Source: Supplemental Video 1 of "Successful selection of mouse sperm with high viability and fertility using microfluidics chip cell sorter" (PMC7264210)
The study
The authors collect epididymal sperm from C57BL/6J mice, pass them through a cell sorter, and examine their motility, fertilising ability and the development of the resulting embryos. They use two kinds of sorter: a conventional flow cytometer, which separates cells by electric charge, and a microfluidics chip sorter, which separates them by pulsed air pressure.

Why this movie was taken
It shows sperm collected with the conventional flow cytometer; a companion movie shows sperm from the chip sorter. The file's caption is only "Supplementary information1", so the match rests on file order and the text. It is a single greyscale panel with no labels, apparently transmitted light, with no fluorescent marker described for it. The incubation and medium for this particular sample are not stated. The file has 274 frames; frame interval, real duration and scale are not given, and there is no scale bar or printed clock.

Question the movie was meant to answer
What movement, if any, do mouse sperm show after sorting with a conventional flow cytometer?

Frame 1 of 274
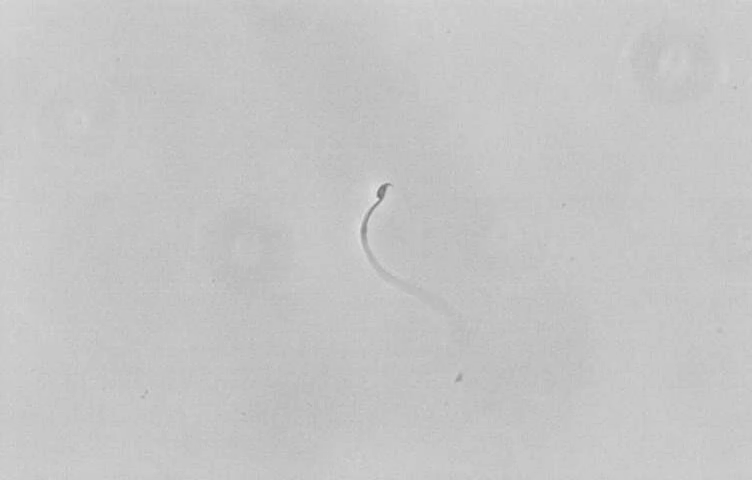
A single mouse sperm, presumably from the charge-based sorter, still has its head joined to its tail, and the experiment asks whether that tail can still drive movement. The hooked head, typical of mouse, carries the condensed paternal DNA beneath the acrosome. Behind the neck, the midpiece wraps the axoneme in mitochondria, and the longer principal piece surrounds it with a fibrous sheath that anchors glycolytic enzymes. In a working sperm, dyneins burn ATP to slide the microtubule doublets past one another, and alternating activity on opposite sides of the axoneme turns that sliding into bends that travel toward the tip. Bicarbonate-driven cAMP signalling and calcium entry through CatSper tune the beat. Sorting could disturb this through shear, pressure, charging, dilution or a leaky membrane that loses ATP and ions.

Here the flagellum holds one broad bend toward the hook through the midpiece and early principal piece, and a second, opposite bend close to the tip, where the tail fades, probably because it rises or dips out of focus. The hook and neck look intact, though transmitted light cannot show whether the plasma membrane or acrosome is. One frame cannot separate a beat caught mid-stroke from a rigid, stalled tail; travelling bends in later frames would show active dynein.

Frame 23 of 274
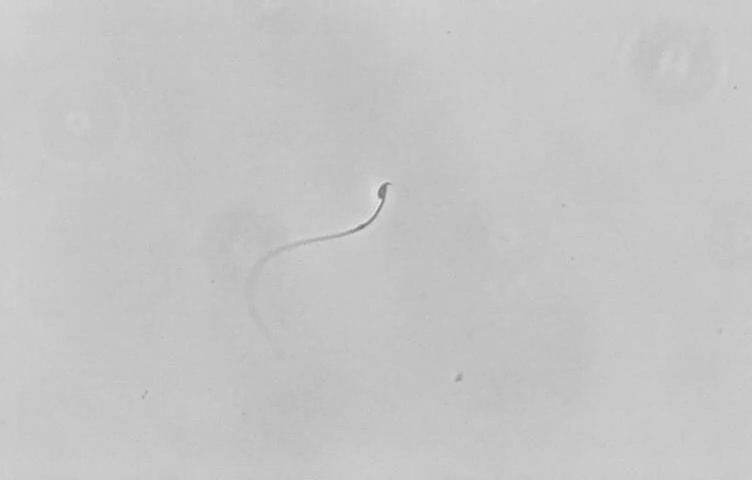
The sperm's flagellum is actively beating: dyneins are still sliding microtubules, so enough ATP and a working axoneme survived sorting. At first the pro-hook stroke is still finishing: over about five frames the bend toward the hook sweeps the distal tail round, while the older opposite bend runs off the tip. The pro-hook bend then moves out of the midpiece and along the principal piece. Behind it the midpiece straightens by about frame 12, then curves the opposite way, away from the hook. That reversal fits dynein activity switching to the other side of the axoneme, and a travelling bend with a new opposing one behind it rules out a stalled tail or one merely pushed by flow.

The head keeps its place and orientation, so it is probably stuck to the glass, and the thrust does not become swimming. A dark thickening stays at the same distance along the tail, near the expected midpiece–principal piece junction; it may be a retained cytoplasmic droplet. The interval covers one reversal, not yet a whole beat, and beat frequency cannot be calculated without the frame interval.

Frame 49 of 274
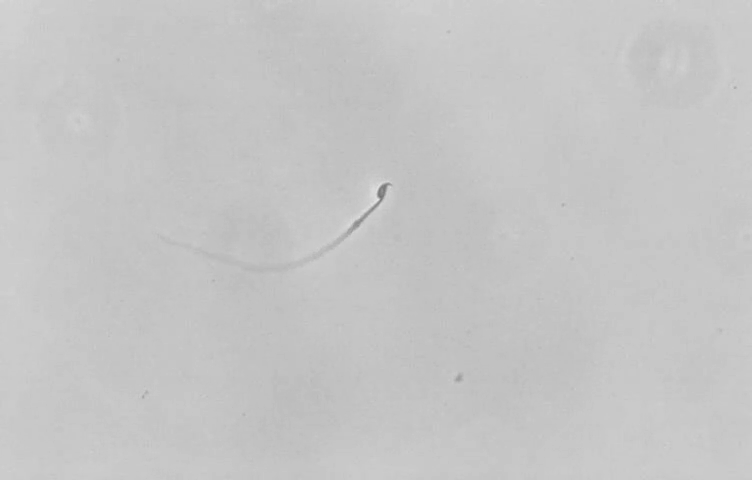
The flagellum completes the second half of its stroke: the bend opening away from the hook tightens in the midpiece, nearly holds its shape, then releases and travels into the principal piece. The earlier hook-side bend runs down toward the tip and flattens out ahead of it. Two opposing bends passing along the tail in turn show that dyneins on both sides of the axoneme still take over from each other after sorting, rather than locking the tail in one curve.

The midpiece builds its bend slowly and unbends faster, ending almost straight. One explanation is that strain builds until the active dyneins let go and the opposing set engages, although how this switch works is still debated.

The head stays put while the tail's angle at the neck changes, so the tail appears to pivot against an anchored head. The midpiece has not yet re-formed a clear hook-side bend, so a full cycle remains unfinished.

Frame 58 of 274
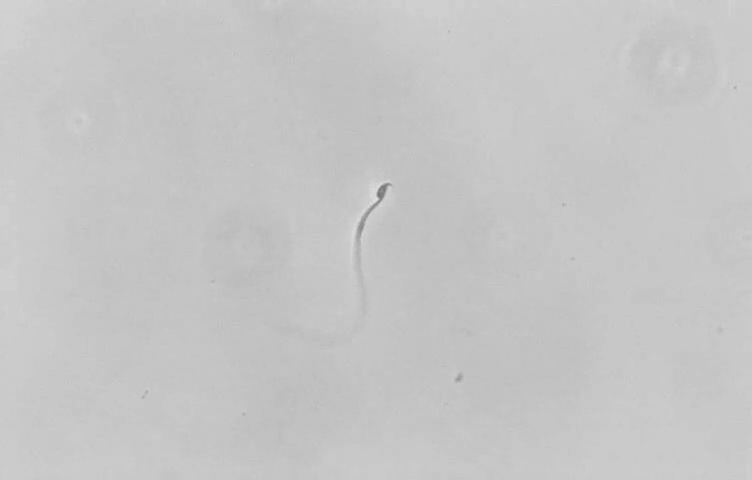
The midpiece now reverses again: dyneins driving the opposite curvature take over and re-form a bend that opens toward the hook. The curve first shows around the thickened region at about frame 50–52, soon includes the stretch just behind the neck, and deepens steadily over only nine frames, faster than the preceding bend away from the hook built up.

That preceding bend moves down the principal piece and tightens, leaving the tail S-shaped with two opposing bends. The shaft between them swings toward the hook side while the far end lags behind. Viscous drag on the distal tail probably adds to this sharpening, alongside local dynein sliding. The last stretch fades as it moves, so the beat probably has an out-of-plane component.

The midpiece has now bent toward, away from and toward the hook again, so this sorted sperm can restart its beat, not just finish one stroke. The whole tail has not yet regained its shape at frame 1, because the opposing bend has not run out to the tip, so the full cycle is still slightly incomplete. The head still has not moved, so the work goes into bending and pushing fluid rather than swimming.

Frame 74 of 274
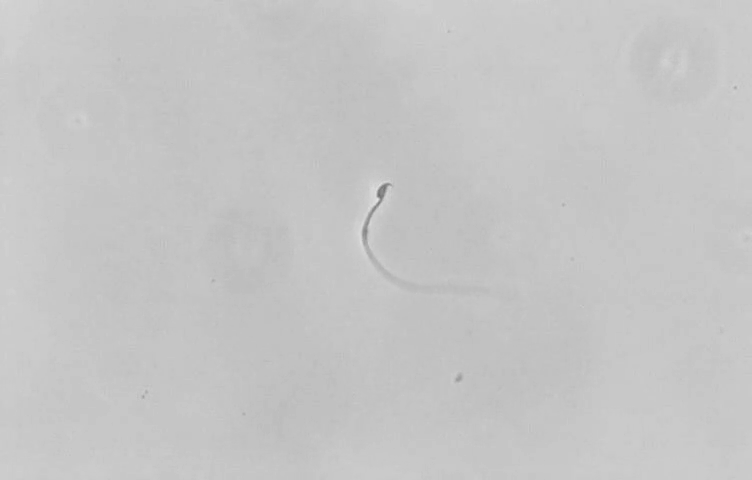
The dyneins that bend the tail toward the hook stay engaged, and the sliding they drive recruits more of the axoneme. The bend begun in the midpiece deepens and extends well into the principal piece, turning the S-shaped tail into one broad C. Its near end barely advances beyond the thickened region, so the bend is growing along the tail more than travelling as a fixed shape. The opposing bend runs ahead of it and disappears near the tip, leaving the distal tail almost straight.

This sweeps the middle of the tail through roughly a right angle toward the hook side, fastest in the first half and slower as the C deepens. Elastic resistance and drag on the long distal tail probably oppose further bending. More of the distal tail is now in focus, supporting an out-of-plane beat.

In mouse sperm, calcium entry through CatSper is reported to favour pro-hook bending, and release from internal stores anti-hook bending (PMC3854790). However, a tethered head can also alter bending, and the opposing bend was strong too, so this sweep alone shows neither hyperactivation nor a calcium source.

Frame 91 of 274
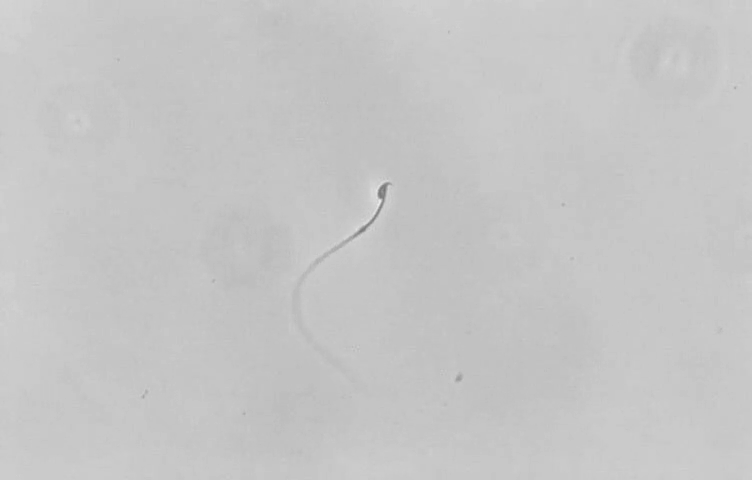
The axoneme releases its deep pro-hook bend and passes it down the tail, while dyneins on the opposite side begin a new bend behind it. The C first opens out as the midpiece straightens. Its apex then moves past the thickened region into the principal piece, so the bend that had mainly been growing now clearly travels. Only after this does the midpiece curve away from the hook, starting just behind the neck and deepening quickly over the last few frames. That order fits the pro-hook dyneins switching off near the base before the opposing set takes over, though shape alone cannot show which arms are active.

The tail is again S-shaped, close to its form at frame 18, so the sorted sperm is repeating its beat at about 73 frames per cycle. This suggests a continuing ATP supply rather than one last stroke. The head remains anchored, and the far tail swings back from the hook side without producing swimming.

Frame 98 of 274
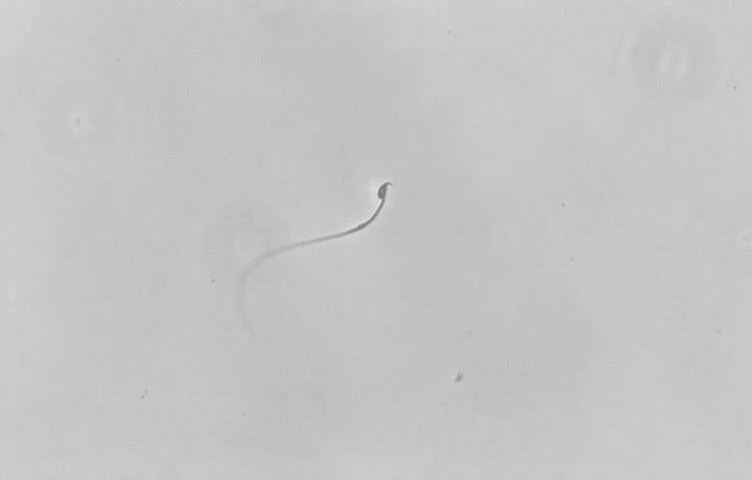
The anti-hook dynein set keeps working and carries its new bend past the midpiece. The part nearest the neck was already curved and hardly changes. Curvature instead builds around the thickened region, so the bend is growing toward the tail by recruiting neighbouring axoneme, much as the pro-hook bend did half a cycle earlier.

The stretch of principal piece beyond it stays almost straight but swings steadily away from the hook side, by about 20 degrees in seven frames. It is probably carried round by sliding at the bend behind it rather than bending itself. This straight stretch also lengthens, because the older pro-hook bend travels on toward the tip while the new one remains near the thickening. The distal tail follows the swing but still curves back toward the hook side, as expected for a bend that has not yet run off the end, with drag probably adding to the lag.

The second cycle is therefore following the first, with the head still anchored.

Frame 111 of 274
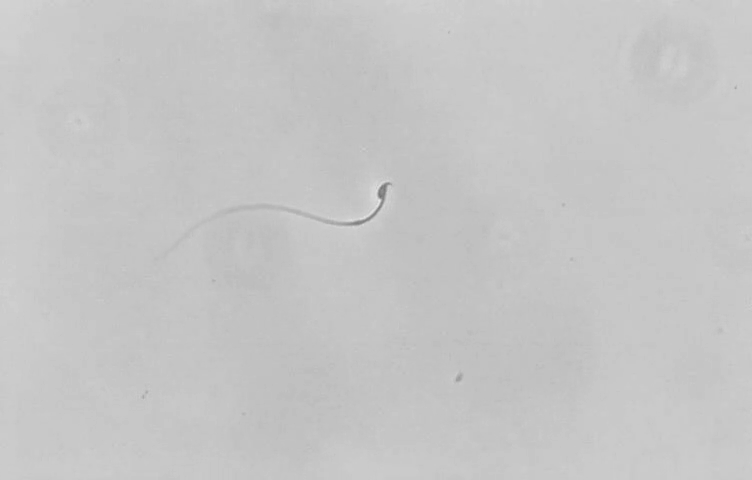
The anti-hook dyneins stay engaged and keep recruiting axoneme beyond the midpiece, while the older pro-hook bend dies out ahead of them. The curve around the thickened region deepens and extends into the start of the principal piece, but the midpiece nearest the neck changes little. As in the first cycle, this bend forms gradually and has not begun to release.

The proximal principal piece swings about another 30 degrees away from the hook side at a fairly steady rate. The distal tail turns through about twice that angle, roughly 60 degrees, catching up after its earlier lag. It can do so because the pro-hook bend first moves a little farther along the tail, then opens into a shallow arc. Fading dynein activity, elastic recoil and viscous drag could each contribute; shape alone cannot separate them.

The stationary head still fits anchoring, so this sorted sperm sustains a second alternating stroke without swimming.

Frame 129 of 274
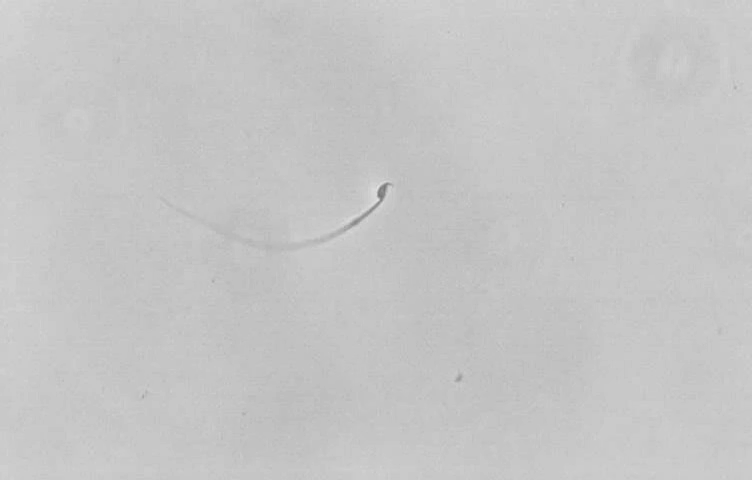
The anti-hook bend reaches its limit, is held and then lets go, repeating the hold-and-release of the first cycle. For about the first 13 frames the midpiece and the region of the thickening keep almost the same curve, while the older pro-hook bend flattens and moves toward the tip. The bend then releases within about five frames. The midpiece nearly straightens, the bend's apex jumps from the thickening well into the principal piece, and the tail becomes one broad arc.

A slow hold followed by quick release fits strain building until the engaged dyneins detach, with stored elastic energy probably helping the recoil. A calcium-dependent change in dynein activity could also contribute. The tail swings at the neck while the head stays put, again as if anchored.

Frame 47 showed the matching stage, about 82 frames ago, whereas the S-shape before this hold came about 73 frames after its predecessor. This long anti-hook hold has therefore stretched the cycle by nearly ten frames. The midpiece has not yet re-formed a clear pro-hook bend.

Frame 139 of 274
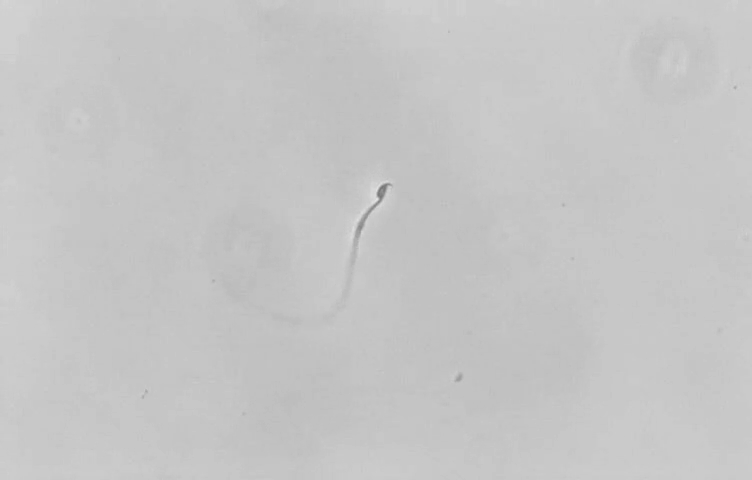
The pro-hook dyneins take over again in the midpiece, answering what was open at frame 129. The midpiece first finishes straightening by about frame 131, and then a bend opening toward the hook forms between the neck and the thickened region and deepens over the following eight or so frames. This repeats the stage seen at frame 55, about 84 frames later, so this cycle ran longer than the 73 frames between the earlier S-shapes, with no sign of failing.

The proximal principal piece swings about 60 degrees toward the hook side at a fairly steady rate, while the midpiece nearest the neck turns much less. Sliding around the thickening therefore probably drives the swing. The older anti-hook bend moves only slightly farther along the tail but tightens markedly, because the distal tail is carried along almost without rotating. Viscous drag on that long end probably helps sharpen the bend, although continuing local dynein activity could do the same. The distal tail fades again at this phase, supporting a repeated out-of-plane component, and the head remains anchored.

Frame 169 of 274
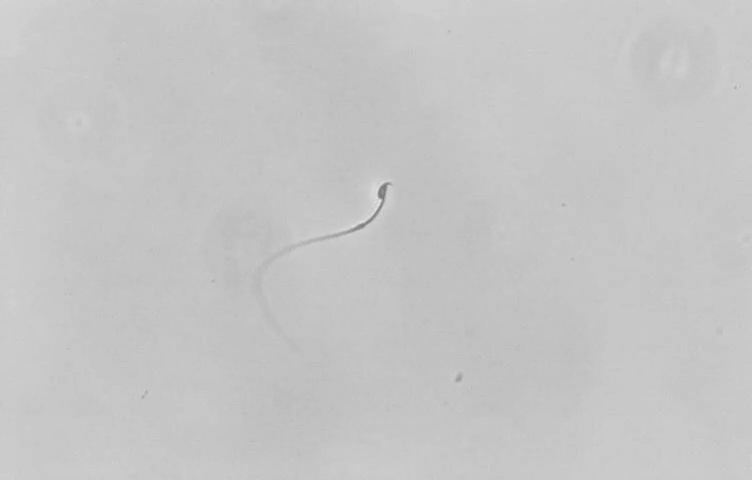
The axoneme completes another pro-hook stroke and hands over to the anti-hook dyneins, entering a third anti-hook bend. The bend in the midpiece deepens around the thickening for about 15 frames, swinging the principal piece well toward the hook, while the older anti-hook bend runs to the tip and is lost. Within about the next five frames the midpiece nearly straightens and the pro-hook apex moves well down the principal piece. A bend away from the hook then forms behind the neck, deepens and carries the proximal principal piece back.

Matching S-shapes came near frames 17, 90 and 164, so about 73 frames per cycle fits this phase; the 84-frame spacing at frame 139 did not mark steady slowing, because a shorter pro-hook stroke made up the time. The midpiece stayed bent away from the hook for about 46 frames in this cycle but toward it for only about 28; in the first cycle the two were nearly equal. The longer anti-hook phase could reflect unequal activity of the two dynein sets or unequal loading by the tether. The head only rocks slightly, still without swimming.

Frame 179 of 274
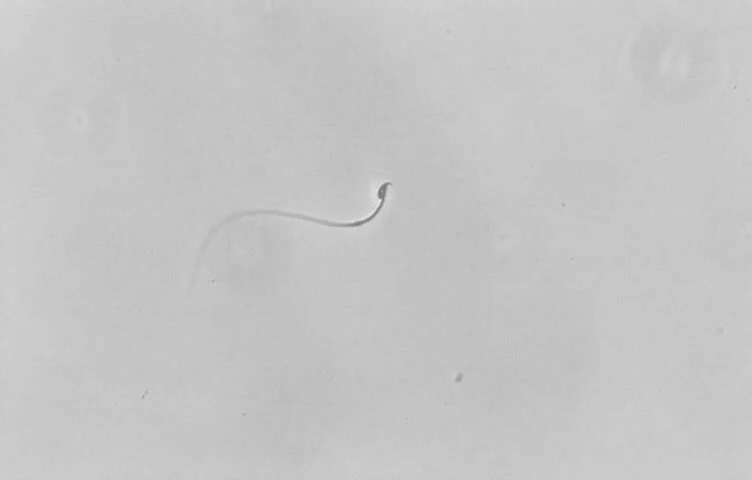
The anti-hook dyneins continue their third stroke by recruiting axoneme beyond the midpiece. The midpiece nearest the neck, already curved, hardly changes, while curvature deepens through the thickening and into the first part of the principal piece. The bend is still growing from its base, with no sign yet of the quick release.

This carries the proximal principal piece nearly 30 degrees away from the hook side at a fairly steady rate. The distal tail turns more than twice as far, about 65 degrees, because the older pro-hook bend ahead opens into a shallower arc while shifting only slightly toward the tip. Fading pro-hook dyneins, elastic recoil and drag could each contribute.

The same shapes passed between frames 95 and 106, so timing and shape still fit a cycle of about 73 frames. The sorted sperm thus keeps a repeatable beat, with its head still apparently anchored and no swimming.

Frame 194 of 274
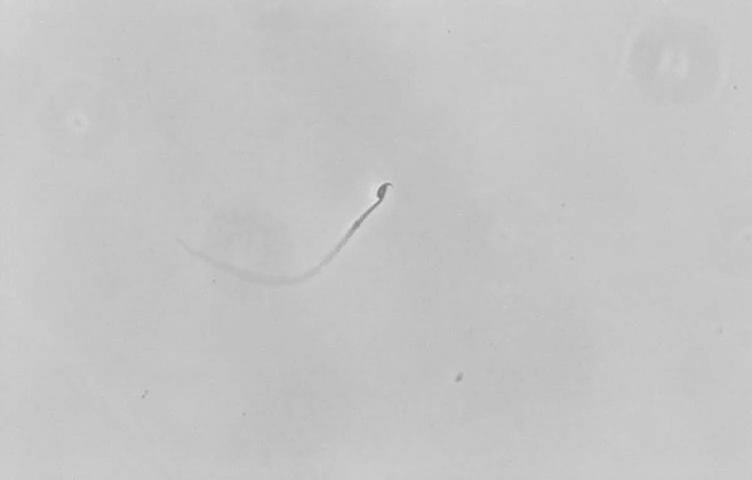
The anti-hook dyneins reach the end of their third stroke and let go, the same hold-and-release as before. For about the first six frames the midpiece and thickened region keep their curve, while the older pro-hook bend ahead opens and runs toward the tip. From about frame 187 the midpiece unbends quickly and is nearly straight by about frame 191–194, with the bend's apex now well down the principal piece.

As it releases, the proximal tail swings toward the hook side. Over the interval the distal tail turns the other way by about 65 degrees as the pro-hook bend runs off the end. These opposing rotations sharpen the travelling bend over the last few frames, probably with help from drag and local dynein sliding.

Matching stages came near frames 51, 135 and 194, so one cycle took about 84 frames and the next about 59, averaging about 72. The bend was held near its limit for a shorter time than in the previous stroke, so variable timing of dynein release may explain the uneven spacing. A clear new pro-hook bend has not yet formed, and the head remains anchored.

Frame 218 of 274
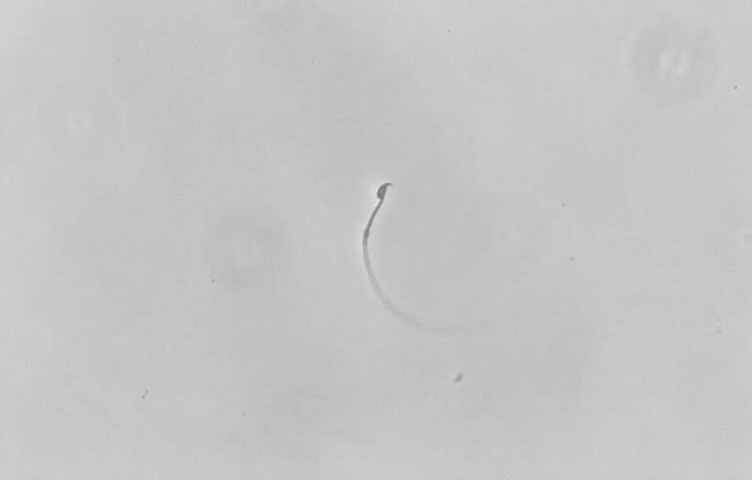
The axoneme makes another complete pro-hook stroke and begins to release it, so dynein switching continues after sorting. By about frame 198 the midpiece has bent toward the hook around the thickened region. That bend deepens and recruits the early principal piece until about frame 214. It swings the principal piece just beyond the thickening through about 75 degrees toward the hook, and the middle of the tail through about 150, while the midpiece nearest the neck turns little.

The older anti-hook bend tightens as it moves down the tail, probably because viscous drag holds back the distal end, then fades near the tip. Within the last four frames the midpiece unbends and the pro-hook apex shifts down the principal piece, leaving one broader C. Dynein detachment with elastic recoil could explain this quick release; no clear anti-hook bend has replaced it yet.

The S-shape near frame 202 matches frame 58 two cycles earlier, supporting the average of about 72 frames. The head still holds its place, so this strong bending produces no swimming.

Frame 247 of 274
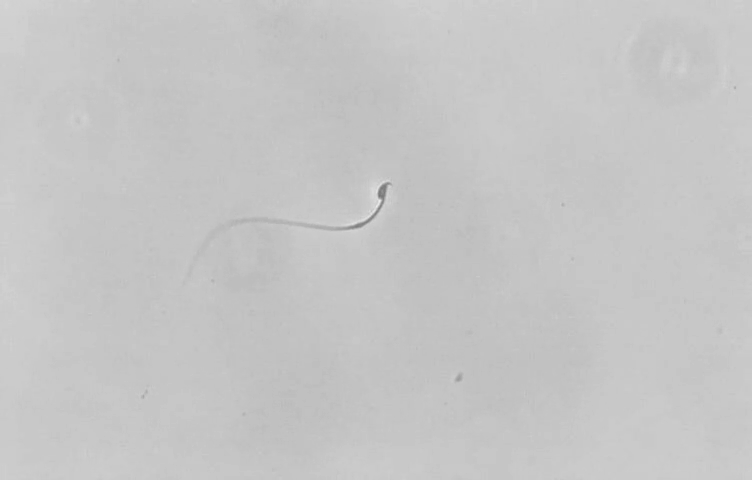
The opposing dynein set takes over, answering what was open at frame 218, and the axoneme starts a fourth anti-hook stroke. The midpiece is almost straight by frame 222 and curves away from the hook from about 224, while the pro-hook bend travels down the principal piece. The midpiece nearest the neck then changes little after about 233, and curvature deepens around the thickening, so the bend again grows tailward from its base.

The proximal principal piece swings away from the hook quickly at first, then progressively slower, about 20 degrees in the first five frames after 228 but only about 5 in the last five. Rising elastic resistance and drag probably oppose the dyneins as the bend nears its limit; it has not yet released. The distal tail turns farther, as the pro-hook bend moves toward the tip and opens.

The S-shape at frame 228 comes about 64 frames after the one at 164, sooner than the 73-frame spacing before it, so the rhythm shows no progressive slowing. The head remains anchored, without swimming.

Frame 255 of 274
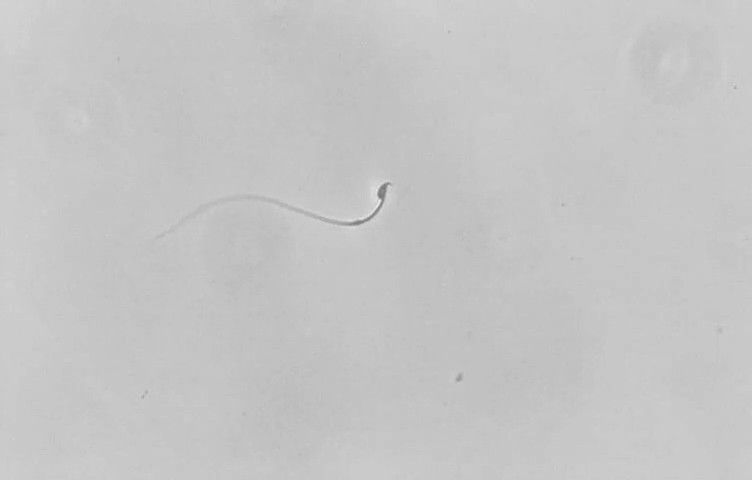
The anti-hook dyneins are still at work, so the fourth stroke is held and builds slightly rather than letting go. Curvature deepens modestly around the thickening while the midpiece nearest the neck hardly changes, so the active zone still seems to lie tailward of the neck.

The proximal principal piece swings only about another 10 degrees away from the hook, as expected for a bend close to its limit. The distal tail turns more than twice as far, mainly because the older pro-hook bend opens into a broad arc with little clear travel toward the tip. Fading pro-hook activity, elastic recoil and drag could all contribute.

Release began roughly 27, 35 and 23 frames after the matching S-shape in the first three strokes. About 27 have now passed without it, within that variation. The sorted sperm keeps beating with its head anchored.

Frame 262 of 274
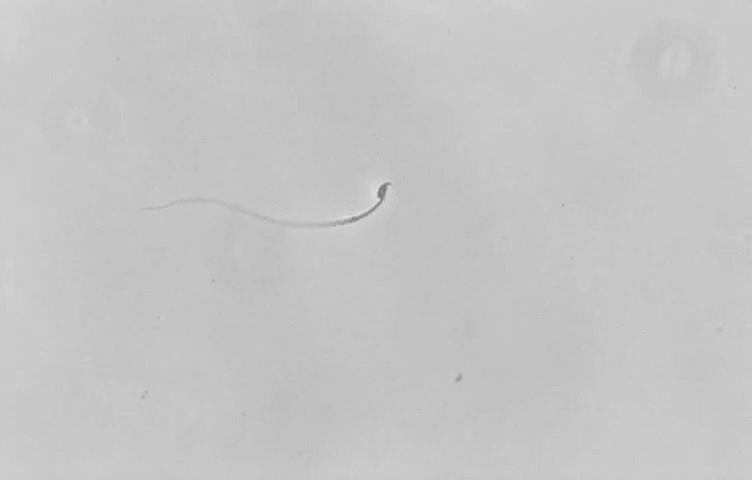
The anti-hook dyneins finally let go, so the fourth stroke ends in the same hold and quick release as the earlier ones. Through about frame 260 the midpiece and thickened region keep nearly the same curve. Ahead of them the older pro-hook bend now clearly moves toward the tip and flattens, turning the distal tail farther away from the hook.

The midpiece begins to unbend at about frame 261. Most of the change falls in the last frame step, when the curve around the thickening opens and its apex moves into the principal piece. The proximal tail swings back toward the hook by about 15 degrees. A jump that abrupt fits dynein detachment with elastic recoil, unless frames were dropped.

Release comes about 33 frames after the S-shape, close to the second stroke's 35, so the third's shorter hold was not a trend. The midpiece is still bent away from the hook, with no pro-hook bend yet, and the head remains anchored.

